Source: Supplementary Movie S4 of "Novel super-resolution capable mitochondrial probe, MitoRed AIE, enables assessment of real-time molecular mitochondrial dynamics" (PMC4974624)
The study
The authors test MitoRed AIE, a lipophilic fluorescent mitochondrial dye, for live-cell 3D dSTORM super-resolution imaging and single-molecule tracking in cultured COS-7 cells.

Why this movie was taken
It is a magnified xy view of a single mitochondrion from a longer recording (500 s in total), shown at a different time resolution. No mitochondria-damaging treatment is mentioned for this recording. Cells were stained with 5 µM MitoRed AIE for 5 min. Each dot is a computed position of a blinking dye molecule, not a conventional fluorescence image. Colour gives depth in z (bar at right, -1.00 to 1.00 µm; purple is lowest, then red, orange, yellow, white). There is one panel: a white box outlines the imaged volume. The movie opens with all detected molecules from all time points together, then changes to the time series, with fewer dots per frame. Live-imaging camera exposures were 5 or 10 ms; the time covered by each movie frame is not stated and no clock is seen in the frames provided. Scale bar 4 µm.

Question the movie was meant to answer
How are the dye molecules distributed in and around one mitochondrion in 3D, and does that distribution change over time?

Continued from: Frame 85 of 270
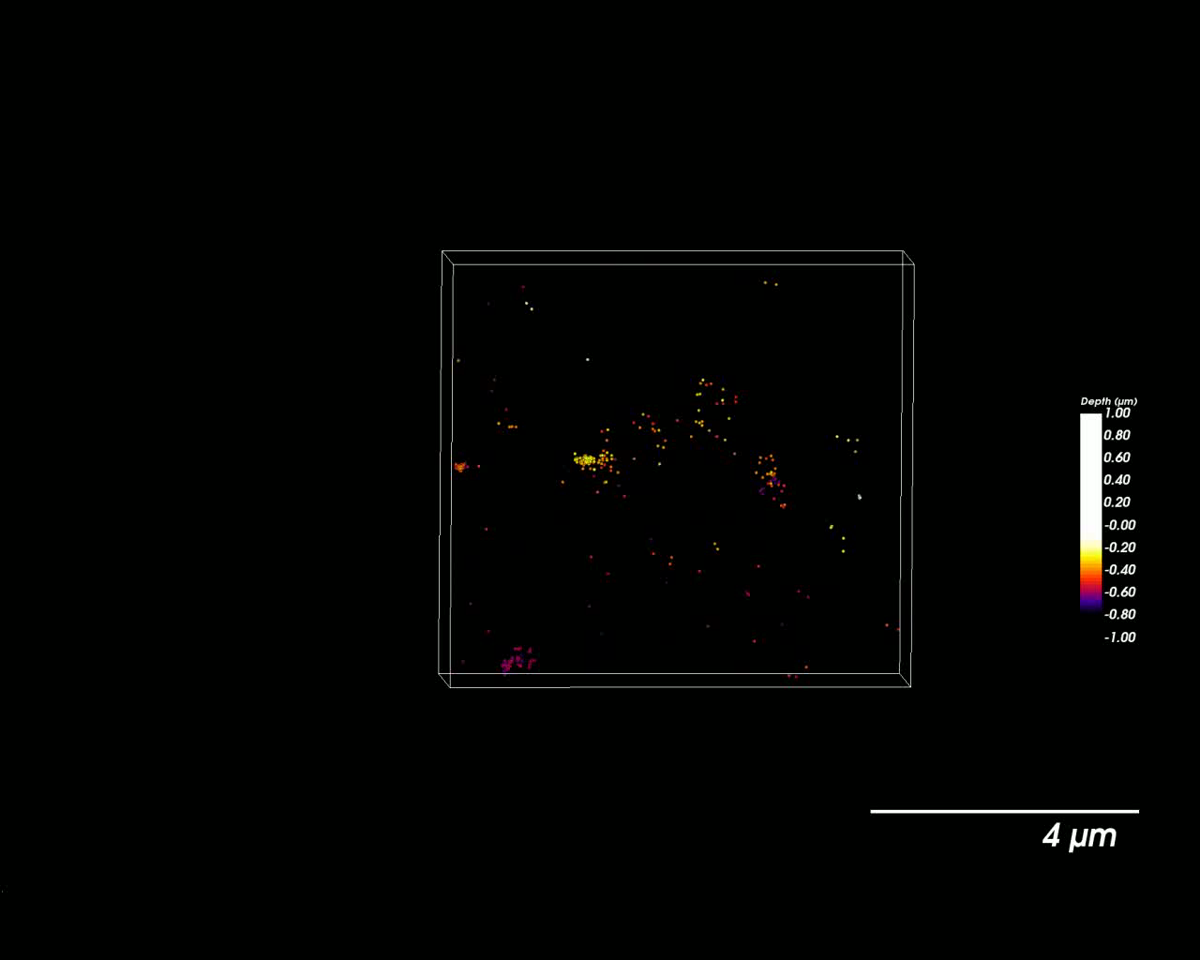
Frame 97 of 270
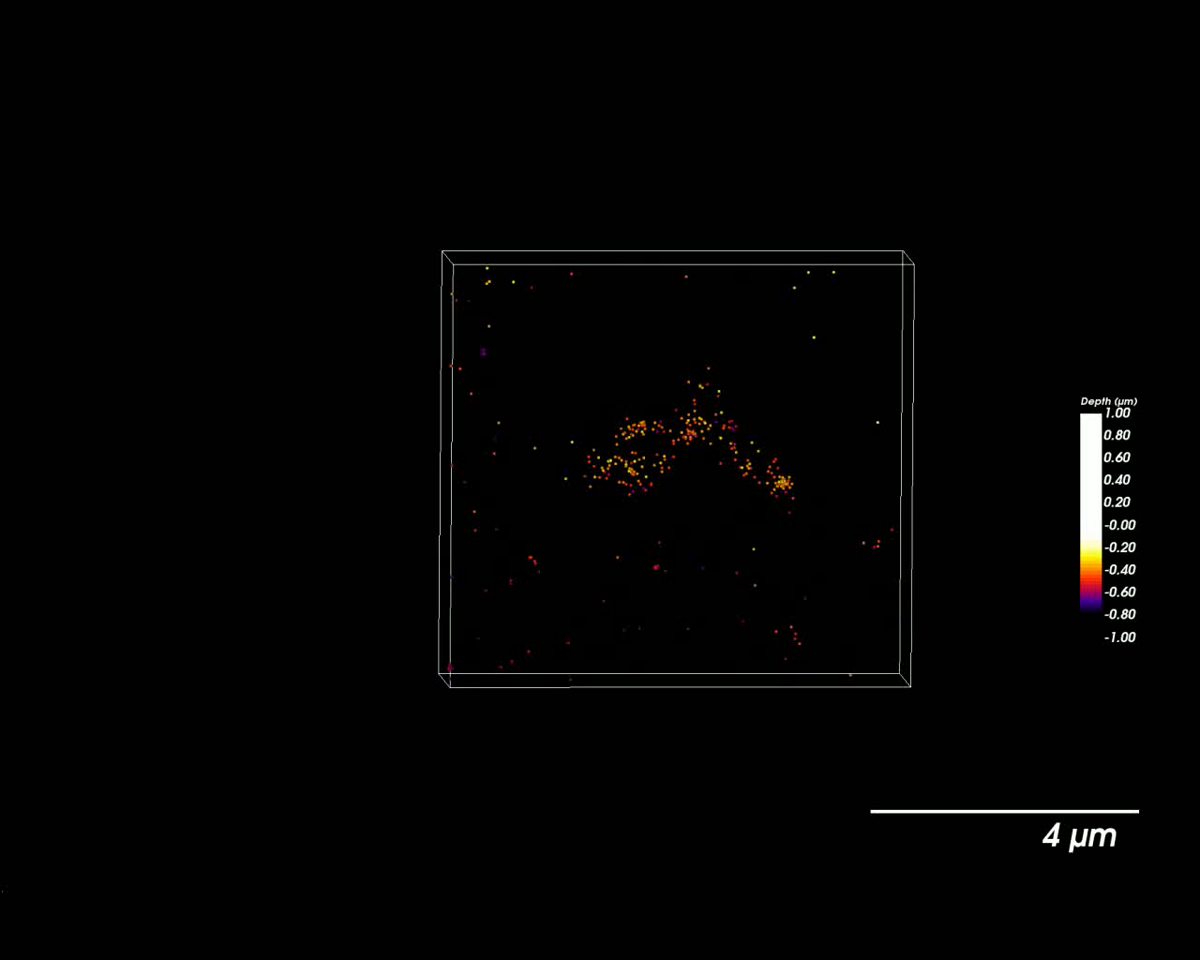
The mitochondrion keeps its bent course, and MitoRed AIE detections now concentrate more clearly in it than around it. After the tight shallow cluster vanished, the lobe passed through a hook and a slanted band, then filled as an oval a little over 1 µm across. Its centre lay near -0.3 µm and its margins near -0.5 µm, as expected of a domed body.

The lobe then opened into a ring, and now has upper and lower bands that meet toward the elbow around a sparse middle. Its outer and lower edges stayed within about 0.1-0.2 µm through these last changes, so fresh sampling of one stable body explains them better than bending. The recurring sparse middle still leaves a folded or looped tubule possible.

The elbow's tip thinned while molecules gathered about 0.6 µm nearer the hollow, linking lobe and arm. Over the interval as a whole the tip reached as far out as before, so this is sampling rather than retreat. The near-continuous path again argues against fission.

Midway, a tight clump appeared just beyond the lobe's lower outer end, close to where a dye source had earlier seemed to leave it, then vanished. A return to the same spot hints at a contacting membrane or thin extension there, without identifying it. Elsewhere outside, the deep patch vanished, leaving mostly isolated molecules and small, brief groups.

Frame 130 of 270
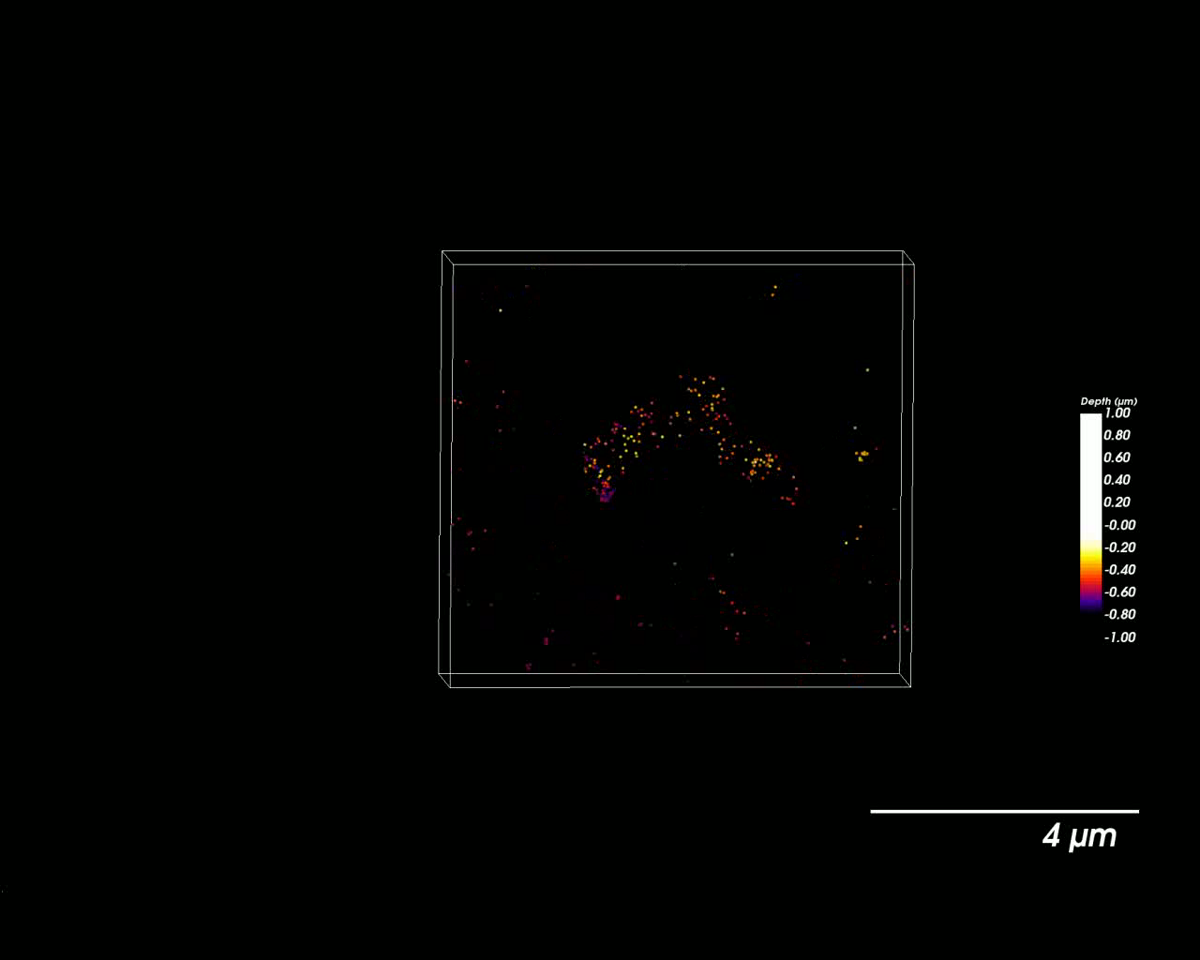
The mitochondrion still holds its bent course, while MitoRed AIE detections keep changing place within it. In the lobe they repeatedly outlined an open form, clearest as a ring about 1.2 µm across with a dense outer edge, before partly filling the middle. They now form a slanted band about 0.6 µm wide, with the lower inner side nearly empty. Recurrence of the ring keeps a curled or looped tubule possible, but the quick change to a band fits uneven sampling equally well.

A compact cluster near -0.65 to -0.7 µm has appeared at the lobe's lower outer end, below molecules near -0.25 µm close by. It may mark the organelle's underside, a downward tilt or a neighbouring membrane.

The elbow tip refilled early, and dense clusters then appeared at several places around it. Taken together, these snapshots place the tip about 0.07 µm farther out than the previous interval and about 0.35 µm beyond its position at the start, so the elbow has slowly drawn out into a knob. The arm kept its path, apart from a shift of a few hundredths of a micrometre toward the outer side of the bend.

Outside, small clumps below the elbow and lobe came and went, and a shallow one now lies beyond the arm, all without trails to the mitochondrion.

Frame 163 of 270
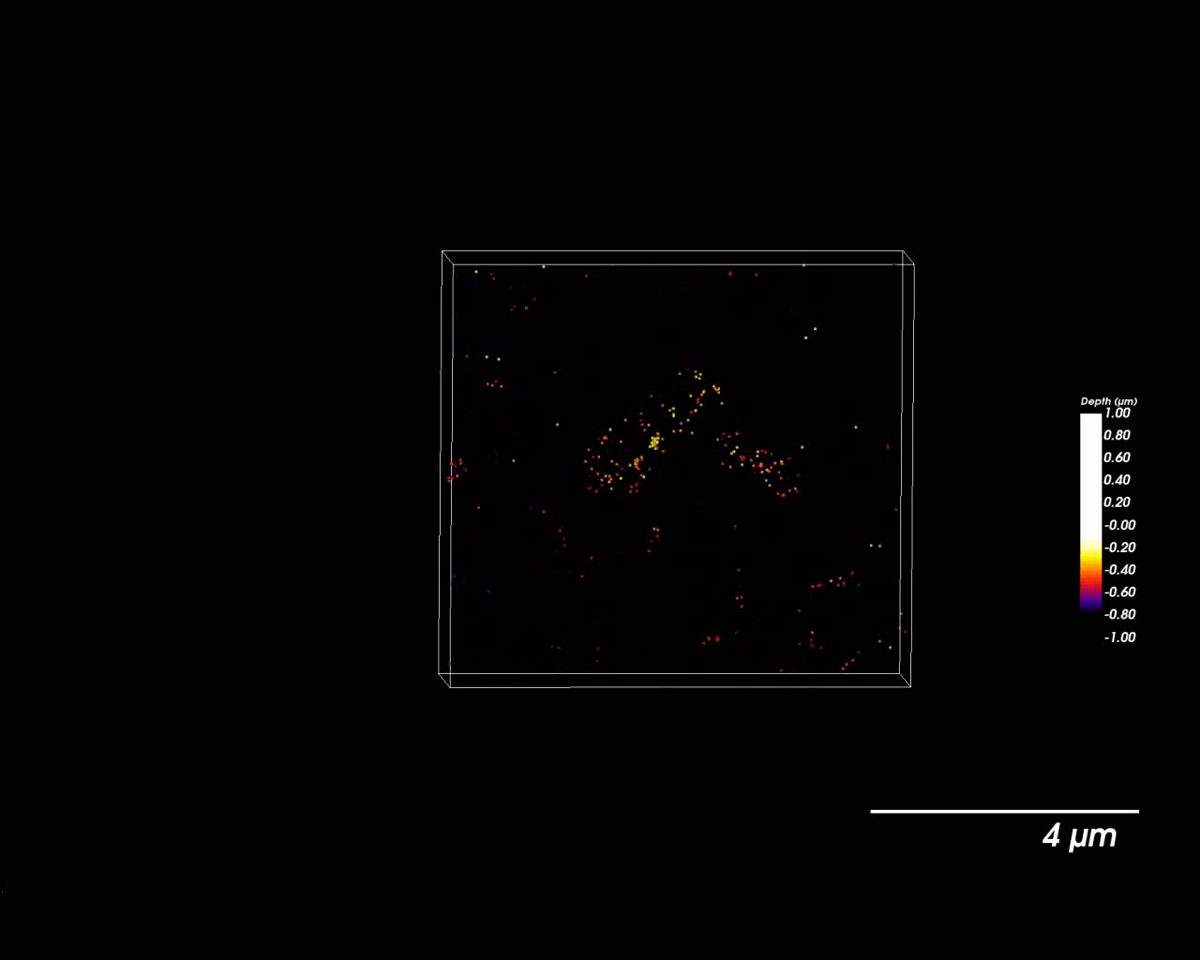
The mitochondrion holds its position and bent shape, and MitoRed AIE continues to be detected along it at nearly the rate of the previous interval. Over the longer run it has dimmed somewhat: about 110 molecules per snapshot lie in the organelle, against nearly 140 soon after the start, while the count around it stays near 50. Bleaching, dye leakage or fewer molecules switching on could each do this. The retained dye is compatible with a maintained membrane voltage, although nothing here measures voltage directly.

Bright spells move between parts of the organelle. The lobe thinned to a small outer group while a dense cluster near -0.3 µm formed at the elbow. The lobe then refilled to about 1 µm across, and a cluster later appeared in the arm. Now the densest spot, near -0.25 µm, lies on the lobe's inner side. No trail connects these clusters, so separate molecules switching on is likelier than one patch travelling. The gap beside the elbow closed and reopened, again fitting sampling rather than fission.

The deep cluster under the lobe vanished early, making a lasting downward tilt unlikely. Outside, a patch came and went just below the lobe's outer end. Then a very tight shallow spot lit up in the elbow's hollow and vanished within two or three snapshots, followed by a few molecules nearer the lobe; one nearly immobile molecule blinking repeatedly would look like this. Short rows of mostly deeper dye also appeared, perhaps moving molecules or labelled membrane strands.

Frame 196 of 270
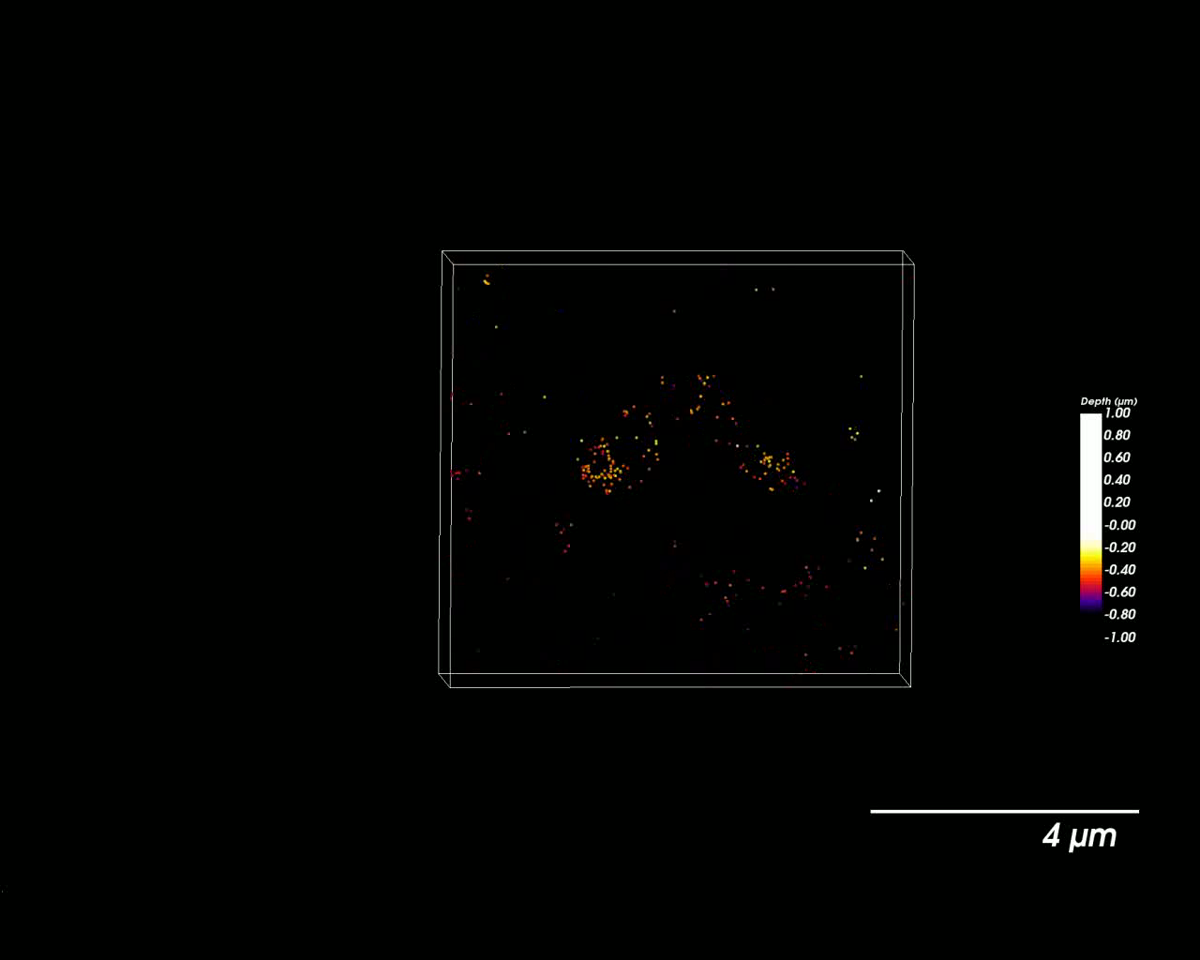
The mitochondrion still holds its bent course while MitoRed AIE detections shift within it, and the number of molecules detected in it has barely changed over this interval. Its arm is not quite still: its axis now lies about 0.1 µm farther toward the outer side of the bend than at the start, while the surrounding dye pattern has not moved. That is slow movement or reshaping of the organelle itself.

The lobe opened into a ring about 1 µm across with a dense lower edge near -0.5 to -0.6 µm, became a curved band along its outer and upper sides, then reopened. Detections are now concentrated at its outer end, in a group about 0.6 µm wide near -0.4 µm, leaving the inner side sparse. The ring's recurrence keeps a looped or hollow-looking body possible, but its outline has not moved progressively. The arm narrowed to a chain joining the elbow, then repeatedly thinned and refilled in place, again without sign of lasting fission.

Below the mitochondrion, two dense, deep patches about 1.6 µm apart appeared and vanished at different times, probably separate confined sources. Sparse dye near -0.5 to -0.6 µm now spans nearly 2 µm there, overlapping the region of earlier short rows. This recurrence hints at a persistent deeper membrane, perhaps endoplasmic reticulum or lower plasma membrane, sampled intermittently.

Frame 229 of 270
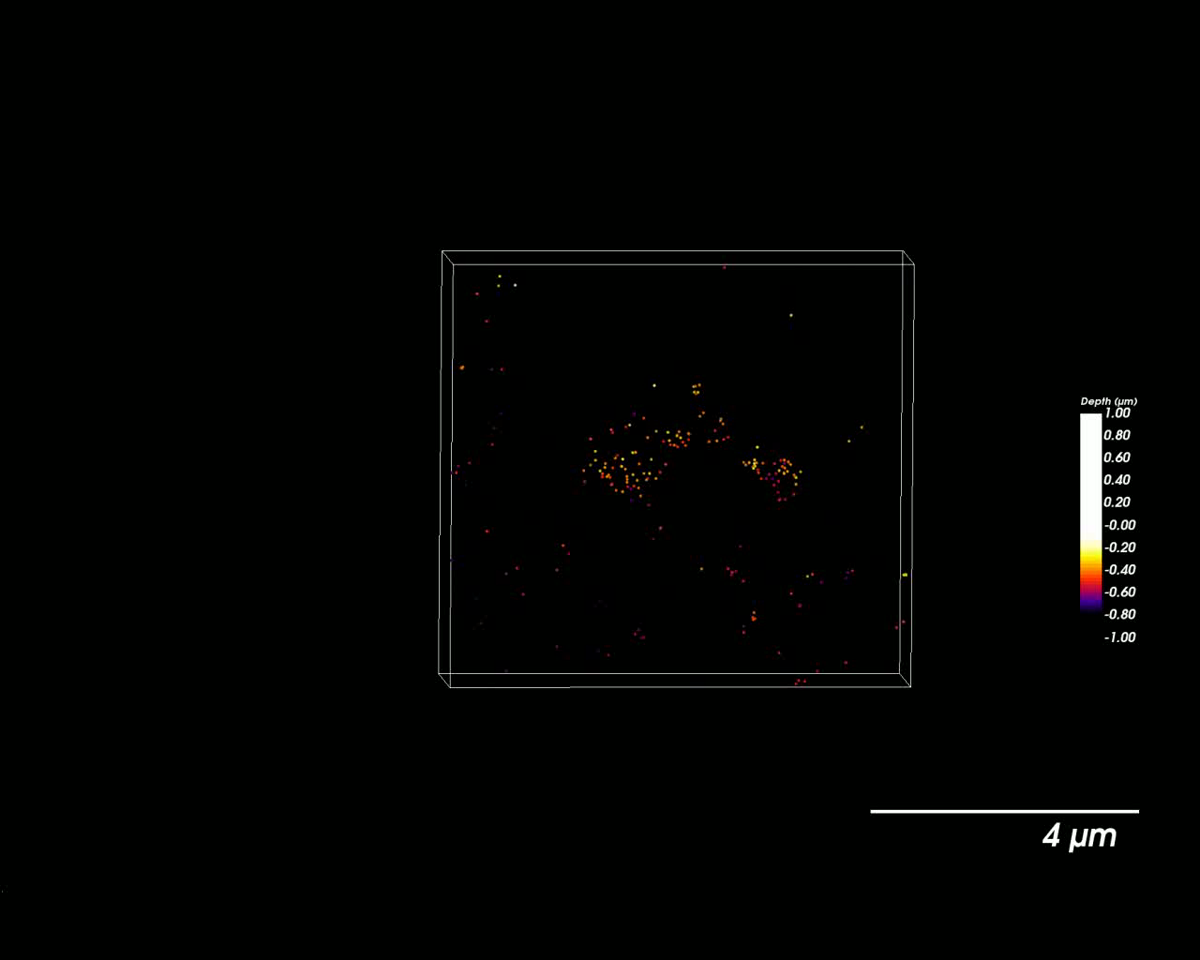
The mitochondrion keeps its bent course and its MitoRed AIE enrichment, while detections again alternate between its parts. In the lobe they split into inner and outer groups, then nearly vanished except along the upper margin, before refilling to about 1.2 µm across within its former outline. The arm stayed densely labelled while the lobe was nearly empty, so the organelle as a whole did not lose dye. Local differences in which molecules are active fit better than brief depolarisation of a connected organelle. The link from elbow to arm became nearly continuous before the present gap of about 0.5 µm opened, again without evidence of fission.

Depth is steady: lobe and outer arm keep typical depths near -0.4 to -0.47 µm throughout, and only the sparse elbow tip briefly read deeper, near -0.55 µm. The organelle is therefore not sinking; the tip was probably sampled on its underside.

Below the lobe's outer end, deep dye appeared as a short row and later as paired patches. A dense compact clump near -0.4 µm then flared about 0.6 µm from the lobe, with a much deeper one below the elbow, and both were gone within about three snapshots. Similar bursts had appeared beside this end before, so a membrane that touches or passes the mitochondrion there may be lit repeatedly.

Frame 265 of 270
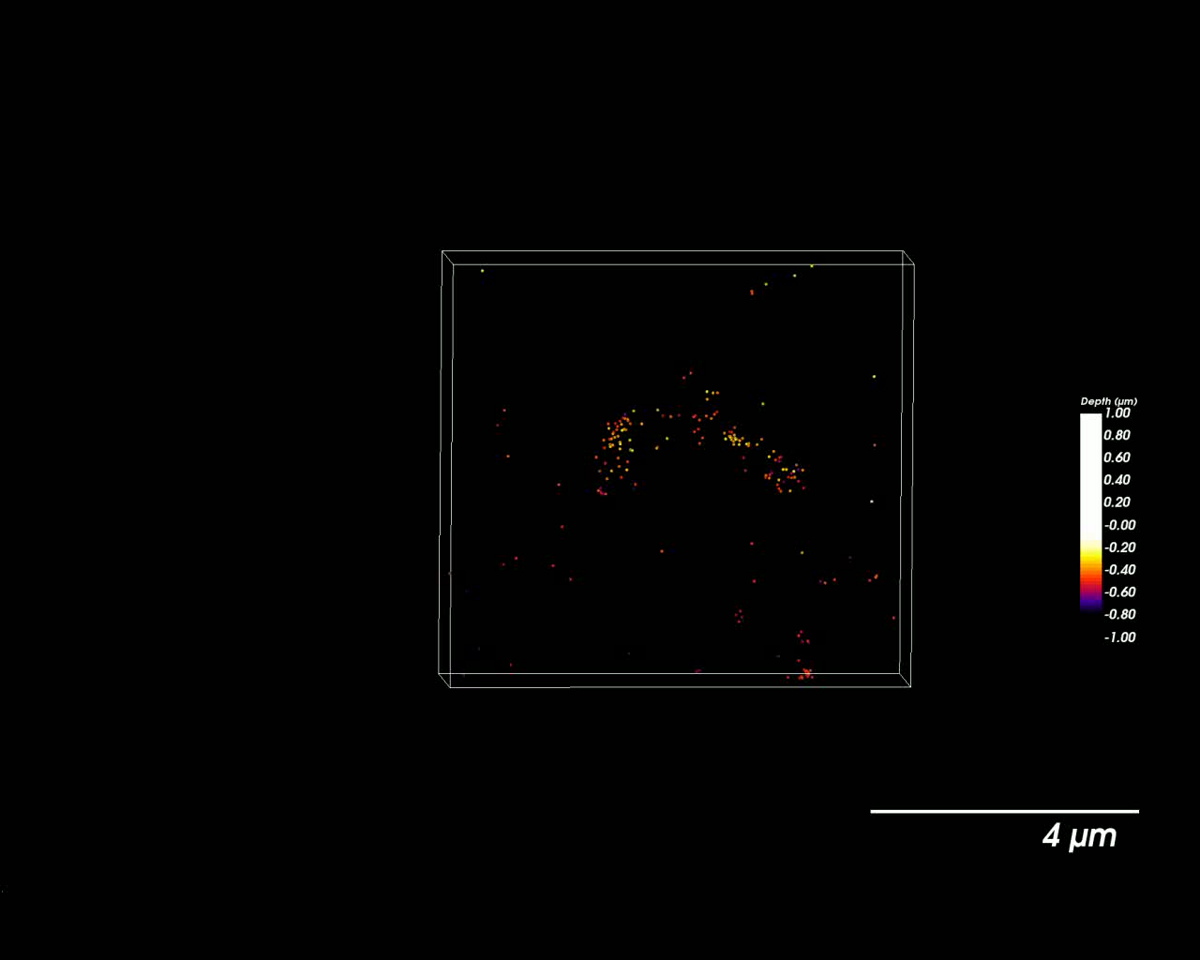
The mitochondrion nears the end of the series with its bent course intact, but fewer MitoRed AIE molecules are detected in it: about 94 per snapshot, against nearly 140 early on. The elbow has lost about half and the lobe about a third, while the arm has lost less and the surroundings hold steady. Local bleaching, dye leaving, or fewer molecules switching on could explain this; it is not proof of voltage loss.

The lobe split into upper and lower groups, then molecules repeatedly traced a hook open toward the elbow. They now form a slanted band about 0.5 µm wide and 1.2 µm long, leaving the lower inner side nearly empty. Pooled over this interval, a spot about 0.3 µm wide inside the lobe holds less than a quarter of the molecules typical of the lobe, so the sparse middle is now a lasting feature rather than chance in single snapshots. A curled or looped tubule, a cup shape, or a rounded body labelled mainly at its boundary, whose edges look denser from above, would all give it.

The arm filled densely near -0.5 to -0.6 µm, thinned, then refilled in place. The gap beside the elbow closed, reopened and closed again, so there is still no sign of lasting fission.

Outside, sparse, mostly deeper dye persists, with a small new cluster near -0.5 µm far below the arm, probably another local burst.

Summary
A mitochondrion's outer and folded inner membranes can hold lipophilic dye. Voltage across the inner membrane also concentrates many positively charged dyes, and MitoRed AIE may partly depend on it. The pooled map (frames 1-16) shows a bent organelle about 3.5 µm long, with a broad lobe, an elbow and a narrower arm. Its upper face lies near -0.2 to -0.4 µm, with sparser, mostly deeper dye around it.

From frame 17 the mitochondrion kept this bent course but slowly changed shape. Pooling neighbouring snapshots, the lobe widened from about 0.5 µm (frames 17-20) to 0.75-0.85 µm by frames 21-28 and about 0.95 µm later. The elbow tip advanced about 0.35 µm by frames 98-130, and the arm broadened and crept about 0.15 µm toward the outer side of the bend. The surrounding dye pattern did not shift. Within this outline, detections kept changing place: the lobe read as a band, hook, ring or oval, and the arm nearly emptied at frame 45, then refilled. Links beside the elbow repeatedly closed and reopened, so lasting fission is unlikely. Detections in the organelle fell from nearly 140 to about 94 per snapshot, mainly in lobe and elbow, while those outside held near 50.

Each snapshot shares about half its detections with the next. If the series spans the full 500 s evenly, each frame advances about 2 s and pools about 4 s; this is not stated.

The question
The movie answers this partly. Frame 1 shows the distribution clearly: dye is dense throughout the mitochondrion's outline, with deeper molecules at its margins, and sparse and clustered outside. The distribution does change over time, on two scales. From snapshot to snapshot (frames 37, 61, 97, 265) most of the change is probably different molecules blinking, with some dye moving. Over tens of snapshots the outline itself is remodelled. Frame 83 supports one continuous organelle.

The movie does not show why the outline changed: growth, swelling, unfolding or wider labelling are all possible, and light stress is a candidate, since mitochondria are vulnerable to photodamage during dye imaging (PMC8161535). Dots cannot place dye in the inner or outer membrane, and membrane voltage was not measured.

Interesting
First, the lobe repeatedly appeared as a ring or hook, and in the last thirty or so snapshots (frames 230-261) a spot about 0.3 µm wide inside it stayed nearly free of dye. Sampling alone does not explain that. It could be a curled tubule, a cup-shaped organelle, a region poor in inner membrane, or dye mainly at the boundary of a rounded body. Confidence that the gap is real is moderate; its cause is open. Matrix and outer-membrane markers, followed by electron microscopy of the same organelle, could distinguish these.

Second, a compact dye source could be followed through the lobe and out of its end (frames 54-59), and another alternated between two places in the elbow's hollow (frames 48-52). Both fit single molecules or small vesicles moving and pausing. Dye beyond the lobe's outer end could trace a contacting membrane or a thin tubule; COS-7 mitochondria extend and retract tubules, some 200 nm or less across, mostly at endoplasmic reticulum contacts (PMC7478960). Bursts returned near that end around frames 89-90, 150-151 and 225-227. Confidence in movement is moderate, in a tubule low. Faster tracking with outer-membrane and endoplasmic reticulum markers would test it.

Third, mostly deeper dye formed strands below the mitochondrion in the pooled map, and detections recurred in the same places throughout, although individual bursts were brief and repeated blinking of one molecule can mimic a cluster (PMC7536177). This suggests lasting binding to endoplasmic reticulum or lower plasma membrane, with moderate confidence. Markers for each membrane, unstained controls and depolarisation with FCCP would test identity, background and voltage dependence.

